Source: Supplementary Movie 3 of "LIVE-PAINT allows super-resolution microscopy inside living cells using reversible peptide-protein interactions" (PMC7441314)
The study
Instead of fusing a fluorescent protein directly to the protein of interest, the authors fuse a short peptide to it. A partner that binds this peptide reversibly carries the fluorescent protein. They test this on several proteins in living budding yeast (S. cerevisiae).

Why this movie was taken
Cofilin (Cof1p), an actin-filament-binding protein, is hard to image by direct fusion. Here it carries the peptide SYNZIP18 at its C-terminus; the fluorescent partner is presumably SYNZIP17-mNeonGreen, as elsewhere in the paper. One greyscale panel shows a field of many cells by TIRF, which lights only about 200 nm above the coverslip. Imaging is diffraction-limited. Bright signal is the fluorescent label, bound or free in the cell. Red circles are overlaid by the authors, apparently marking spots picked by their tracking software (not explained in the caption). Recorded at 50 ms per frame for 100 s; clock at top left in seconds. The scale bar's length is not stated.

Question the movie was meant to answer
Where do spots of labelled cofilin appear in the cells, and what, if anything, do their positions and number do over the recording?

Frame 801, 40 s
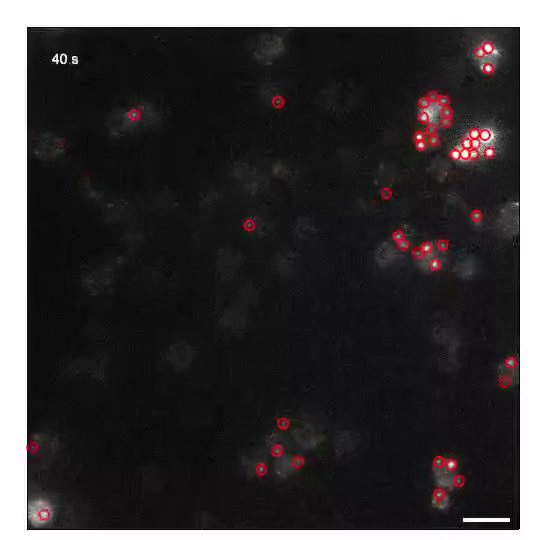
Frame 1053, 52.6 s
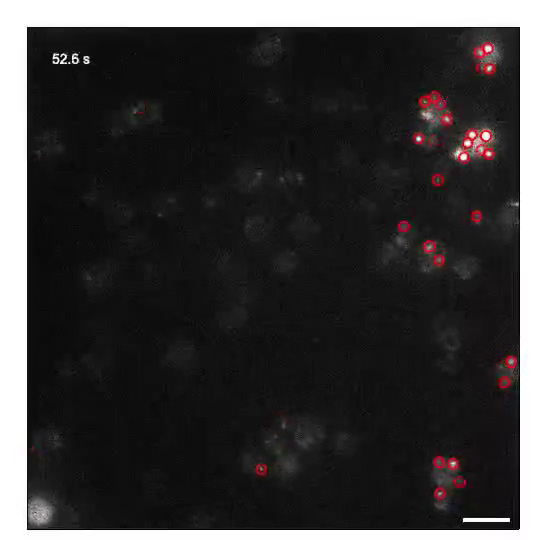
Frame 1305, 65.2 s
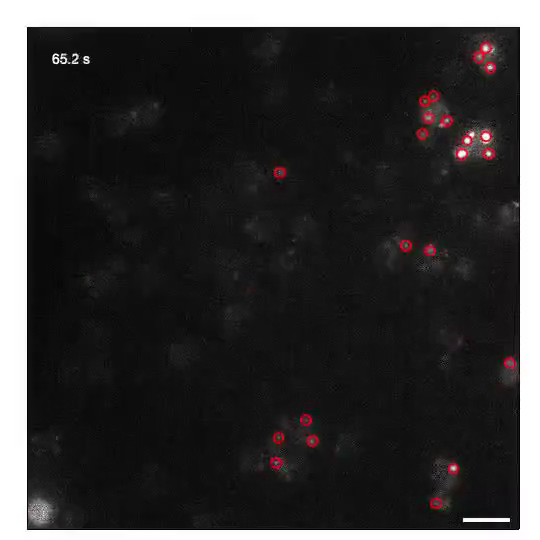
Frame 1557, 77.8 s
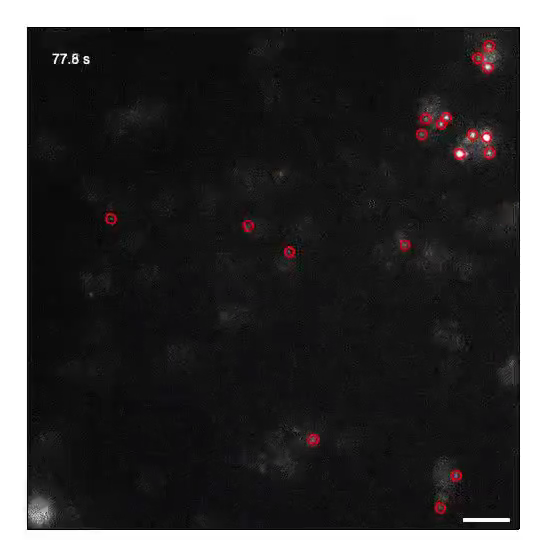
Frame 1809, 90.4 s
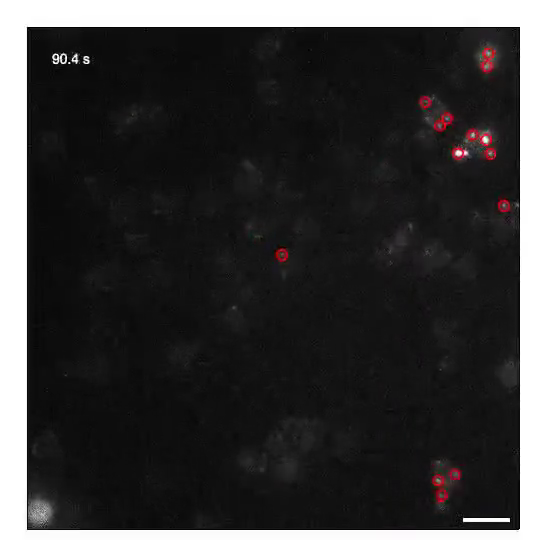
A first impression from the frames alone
Stop-and-go cofilin site visible for about a minute or more. Seen: after its first slide the site creeps slowly, pauses until about 69.4 s, moves again by about two thirds of a mark's width in about 3 s, then stops. It appears as one spot through the second move and is still marked near its final place, intermittently, to the end. Established: the mean cofilin visit to one yeast patch is about 21 s (PMC5014199). Inference: this is probably not one ordinary endocytic patch. Candidates are an actin-associated endosome, a persistent actin structure, or a cofilin-label cluster pulled at intervals along the cortex.

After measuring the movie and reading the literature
Cofilin spot slides, pauses, then slides again
One spot of labelled cofilin in one yeast cell stays visible for over a minute and moves in two slides with a long slow stretch between them, but it is the very spot the authors already show in Figure 6 and Movie 4.

Cofilin helps take apart actin filaments and normally sits on a yeast endocytic patch for about 21.5 s (PMC5014199). The reader noticed one spot that seemed to outlive this and to move in two bouts.

What it is cannot be tested here: there is no endosome, cable or patch marker and no drug. The count is one spot in one cell.

The movement is real. In Movie 3 the spot is marked in every sampled frame from 24 to 76 s. Movie 4 is a close-up of the same spot, matching with a 13.0 s offset and 0.39 pixel rms. It rests, slides at 0.10 um/s, shifts sideways, creeps slowly, slides at 0.26 um/s over about 0.7 um, and rests again. The cell body moves at most half a pixel across each slide, against five to seven for the spot, and the same test recovers an artificial shift. A kymograph shows one ridge. The sideways shift between the slides is the weak point, and after 82 s the spot is marked only 70 of 90 times.

One diffusion coefficient does not give this alternation in 2000 simulated walks at each of three values. Against this, the largest step alone fits the paper's coefficient (P 0.19). How special the spot is depends on the threshold: 14, 5, 1 and 0 of 72 long tracks have two fast episodes at 0.3, 0.4, 0.5 and 0.6 um, and this spot passes only the first two or so.

Long life is common: 72 tracks exceed 21 s and 8 exceed 60 s. The cells were in water and cofilin function was not assayed. In Fig S4 the other label pair shows no clear cofilin puncta by eye, which keeps a label-dependent cluster open. Endosome-like speed (PMC4775215) is only a resemblance, and the spot goes toward the apparent bud, opposite to expected cable flow (inference).

It is not new as an event. Figure 6a-d and Movie 4 show, track and plot this spot as a diffusing cluster with D 0.0065 um2/s. Asked what the range of behaviours was, the authors said different diffusion rates and did not pursue it. What is left is a description of stop-and-go in a published track.

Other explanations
1. Label- or tag-dependent cofilin cluster, moved passively or pulled: about 30%. For: in Fig S4 the SYNZIP pair gives puncta while the Cof1p-MEEVF + TRAP4 panel looks mostly diffuse with no clear puncta, though the caption claims puncta (by eye, and expression may differ); many spots persist. The authors did no cofilin-function assay; they report normal growth and morphology. Against: SYNZIP-actin also shows puncta, and the SYNZIP septin is at the septum.
2. Ordinary patch slowed by imaging in water: about 12%, untested here. For: checks. Against: two separate slides.
3. Successive sites read as one: about 8%. Against: single ridge. For: the 34 s sideways shift; several track colours at the final place in Fig 6b. After 82 s identity is not secured.
4. Plain diffusion, the paper's description: about 4%. One D fails the alternation test, but the largest step alone does not exclude it.
5. Rotation or drift: about 1%.

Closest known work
PMC7441314 (opened): nearest; the same spot, tracked and plotted as diffusion.
PMC5014199 (opened): Cof1-mRFP at wild-type patches 21.5+/-8.9 s, 58.2+/-31.3 s in a quadruple disassembly mutant; different tag.
PMC4775215 (opened): endosomes on actin cables, 125-156 nm/s; similar speed, different markers.
PMC8628263 (opened): vesicles carried by cable flow, citing Huckaba 2004 (not opened).
PMC10683072 (opened by keyword): LIVE-PAINT follow-up; no cofilin hit.
Left as new: only the description of stop-and-go in a published track.

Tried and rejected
Drift or rotation: rejected by masked registration with a working control. My earlier statement that two neighbours stay marked through both slides was too strong: bud-top has no mark at 71-76 s and left-top only 3. Handoff: no second ridge, 34 s shift left open. Single-D walk: fails alternation, not step size. Spliced frames: four large frame differences at 12.6, 25, 36.8 and 61.6 s; the 36.8 s one falls within the first slide on the Movie 3 clock but the slide spans seconds. The earlier claim that this track moves 2.1 um used a linked start at (457,445) at 7.4 s that may be another site; Movie 4 gives about 1.7 um from first to last place.

